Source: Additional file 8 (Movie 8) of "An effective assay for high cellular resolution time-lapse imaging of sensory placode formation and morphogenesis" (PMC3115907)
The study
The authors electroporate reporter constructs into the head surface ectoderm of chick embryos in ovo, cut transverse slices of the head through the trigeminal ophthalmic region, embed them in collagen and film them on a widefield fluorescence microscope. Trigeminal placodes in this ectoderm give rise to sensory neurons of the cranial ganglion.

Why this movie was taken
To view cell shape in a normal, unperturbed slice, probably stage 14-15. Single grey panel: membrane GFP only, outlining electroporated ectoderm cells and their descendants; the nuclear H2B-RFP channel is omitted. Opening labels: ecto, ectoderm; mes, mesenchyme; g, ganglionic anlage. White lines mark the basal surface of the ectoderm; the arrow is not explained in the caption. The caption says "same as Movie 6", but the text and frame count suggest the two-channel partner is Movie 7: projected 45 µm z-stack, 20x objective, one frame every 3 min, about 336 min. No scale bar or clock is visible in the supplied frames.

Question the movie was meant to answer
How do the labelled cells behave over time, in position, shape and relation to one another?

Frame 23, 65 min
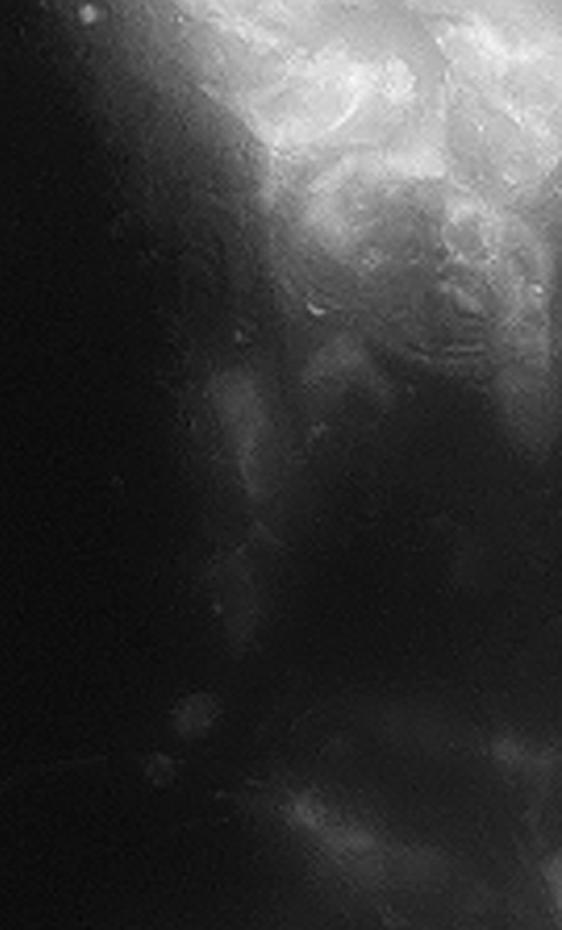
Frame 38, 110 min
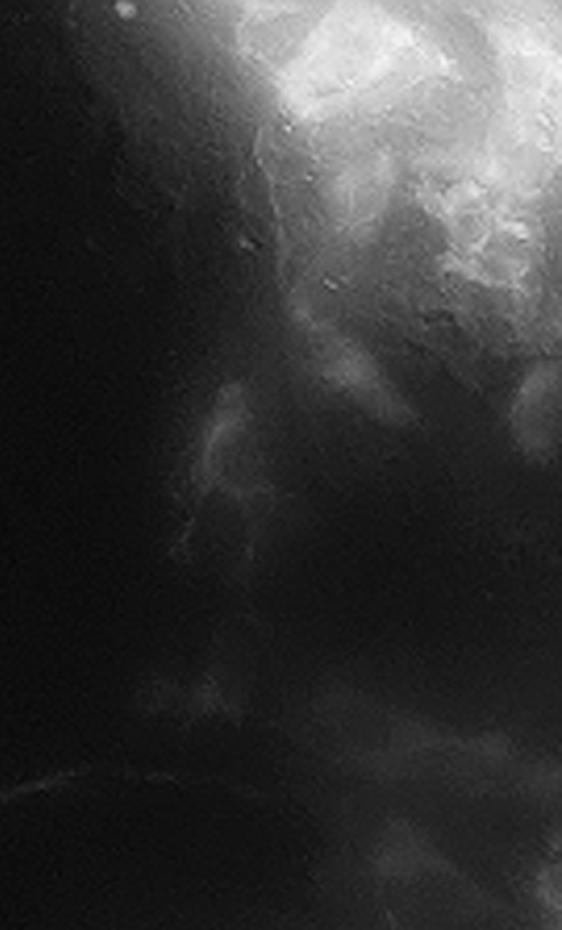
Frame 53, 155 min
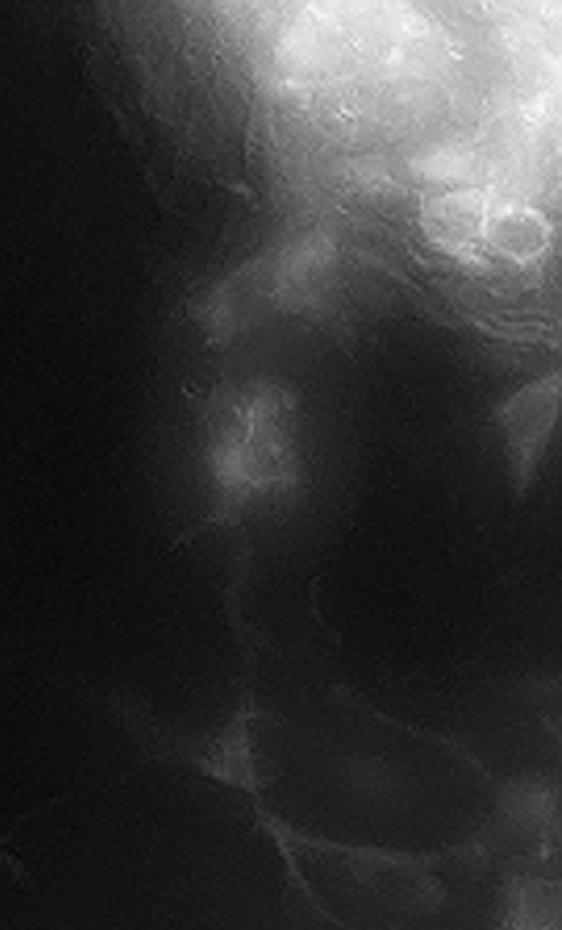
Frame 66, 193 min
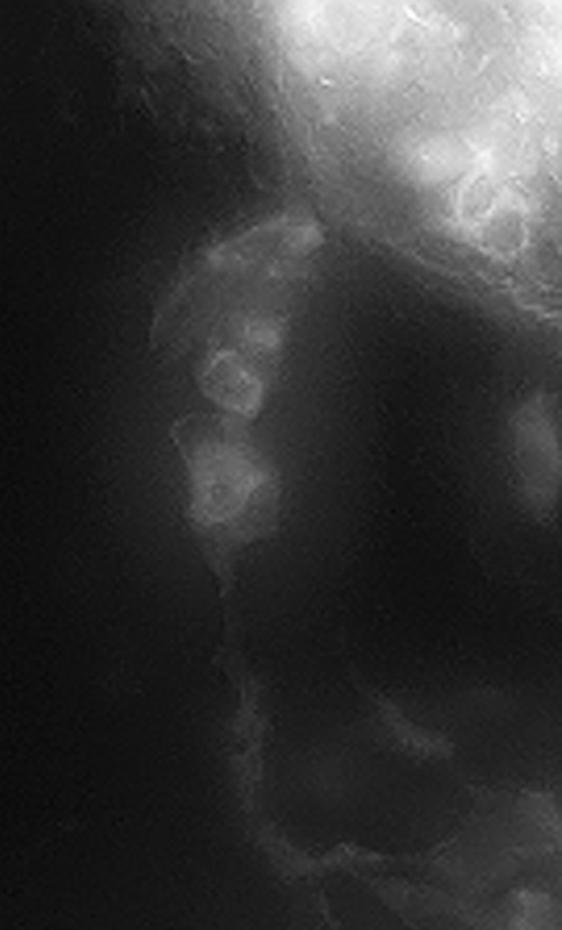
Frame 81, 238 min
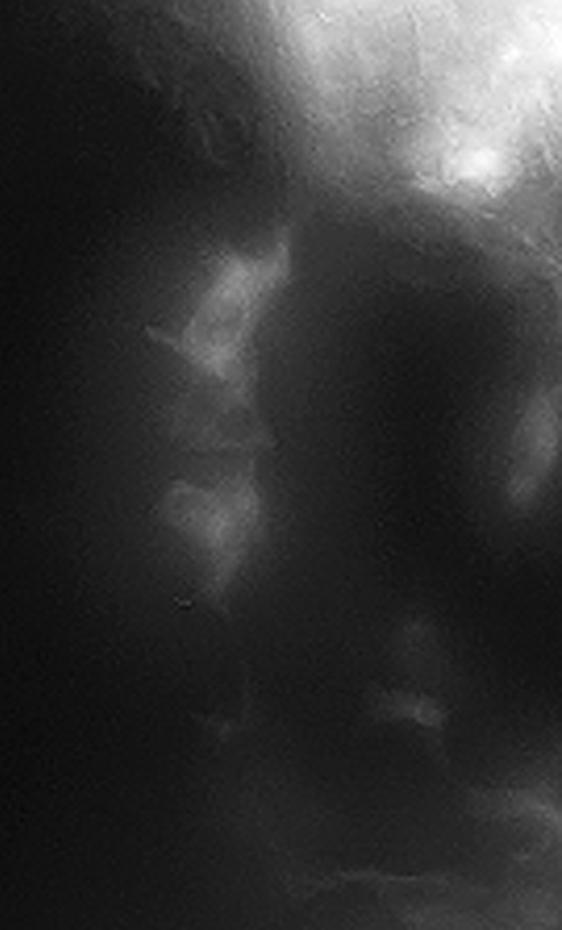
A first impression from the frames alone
Cells exit in two-nucleus pairs, process first, with the last pair in tandem inside one apparent outline. Frames: at 306-336 min one elongated outline fills the exit, with a dark nucleus-shaped oval behind a broad front compartment and, at 336, a bright transverse border. The companion nuclei cited in the notes show two nuclei here and in two earlier outlines (51-116 and 140-155 min). Repeated pairing is not mentioned in the background. Inference: a leader may open the gap for a follower, or sister cells may leave together. Overlap of independent cells in a 45 µm projection is the main alternative.

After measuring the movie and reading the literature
Placode cells leave in strings, not fixed pairs
Young sensory neurons leaving the chick head skin layer sometimes look like pairs, but following their nuclei in one slice shows that two of the three proposed pairs were clearly not together when the first cell left and the third soon split, which fits the strings of single cells already described by the authors.

Three tests the claim needs could not be done: depth (are overlapping cells in contact?), lineage (are they sisters?) and timing statistics (are exits clustered?). The stack is projected, nuclei overlap too much to trace back before about frame 84, and my positive control showed that seven exits are too few. There is also no second slice. What can be tested is whether the named pairs leave together.

Trigeminal placode cells leave the head ectoderm through a gap in its basal border. The first reader saw three pairs, the last inside one apparent outline. Nuclear label in the partner movie confirms two close nuclei at all three times.

Following these nuclei, two of three pairs are not together when the first cell leaves. In the first, one cell is already outside at the start and the other clears the edge at least about 45 minutes later, 93 pixels away, over two nuclear diameters; they converge afterwards in the mesenchyme. In the last, the leader clears the edge while the follower is about 100 pixels behind inside the ectoderm; the follower then catches up. Two outlines can be told apart before they overlap. The dark oval is the follower's nucleus, and the bright transverse border lies behind both nuclei, not between them.

The second pair speaks partly for the first reader: its cells are one nuclear diameter apart at the exit. They then part to 109 pixels within about half an hour. Two further cells, not on the reader's list, also leave within about 15 minutes of each other. Short bunches therefore occur, but none of the three pairs lasts from exit to the end of tracking. The authors' two marked nuclei in movie 6 start well apart, come close within the ectoderm, and separate again before leaving.

The best account for this slice is single cells, sometimes in short strings, using one shared opening, with catching up and projection overlap making brief twos. Whether an earlier cell opens the way for a later one is untested; sister origin is unlikely for the last pair but not excluded.

The source paper already reports individual cells and strings leaving through common openings, reuse of exit points, and processes reaching forward and back. Figure 3A is this sequence, and Figure 4 draws the same route. Searches found no report of paired exit; the nearest outside paper opened concerns pioneer neurons in the zebrafish ear. What remains new is a minor negative detail.

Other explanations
1. Sister cells leaving together. Needs lineage, which could not be run to completion: H and I can be followed back only to about f84-91, and H overlaps another nucleus at f76-80. No clear metaphase was recognised at f56-94, but nuclei overlap too much for this to exclude division. Against: I is 91-100 px from H at f91-93. The paper shows delamination soon after mitosis (Figure 2C), so this stays open. About 7%.

2. Leader opens the gap for a follower. Needs ablation or a measure of gap opening; not available. For: the opening is re-used and strands link successive cells. The authors say cells use exit points used by earlier cells. A persistent opening fits equally well. About 10% as a contribution; compatible with the best explanation.

3. One binucleate cell in the last outline. Against: the nuclei come from separate places and separate outlines. Under 2%.

4. Optical overlap without contact. Needs z-sections; not available. Cannot be separated from contact here.

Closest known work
PMC3115907 (source, opened) is the nearest. Same: shared opening, individual or string exit, close contact, processes both ways. Left as new: only the separations and order of a few exits in one slice, which argue against fixed pairs.

PMC10651105 (opened, passages read), zebrafish statoacoustic ganglion: delaminated neuroblasts coalesce around pioneer neurons. Similar guidance idea; differs in species, organ and stage, and no paired exit in the passages read.

PMC8488300 (abstract only): Xenopus otic neuroblasts leave through breaches in the basal lamina; no pairing stated.

PMC7044445 (opened for 'delaminat'): not relevant to the mode of exit.

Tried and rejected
Exit-interval statistics (CV 0.66, random median 0.86, P=0.80) are withdrawn. A synthetic paired series was not detected (P=0.24), and the contour check shows some exit frames I had read by eye were wrong or undefined: I had been put at f107 but never clears the contour, and D spans f50-57. Ectoderm contour distance depends on threshold and on the cells' own GFP, so it gives ranges only. Phase-correlation drift read 0 despite visible tissue retreat; not used. Registration of movie 6 to movie 7 was weak and inconsistent (0.34-0.56); same-slice identity rests on legends and visible nuclei. Lineage back-tracking was inconclusive. Blob detection split nuclei, so tracks are hand-seeded and refined; some points, such as B at f23, may be off by half a nucleus. Checks failed or returned nothing and were rerun.

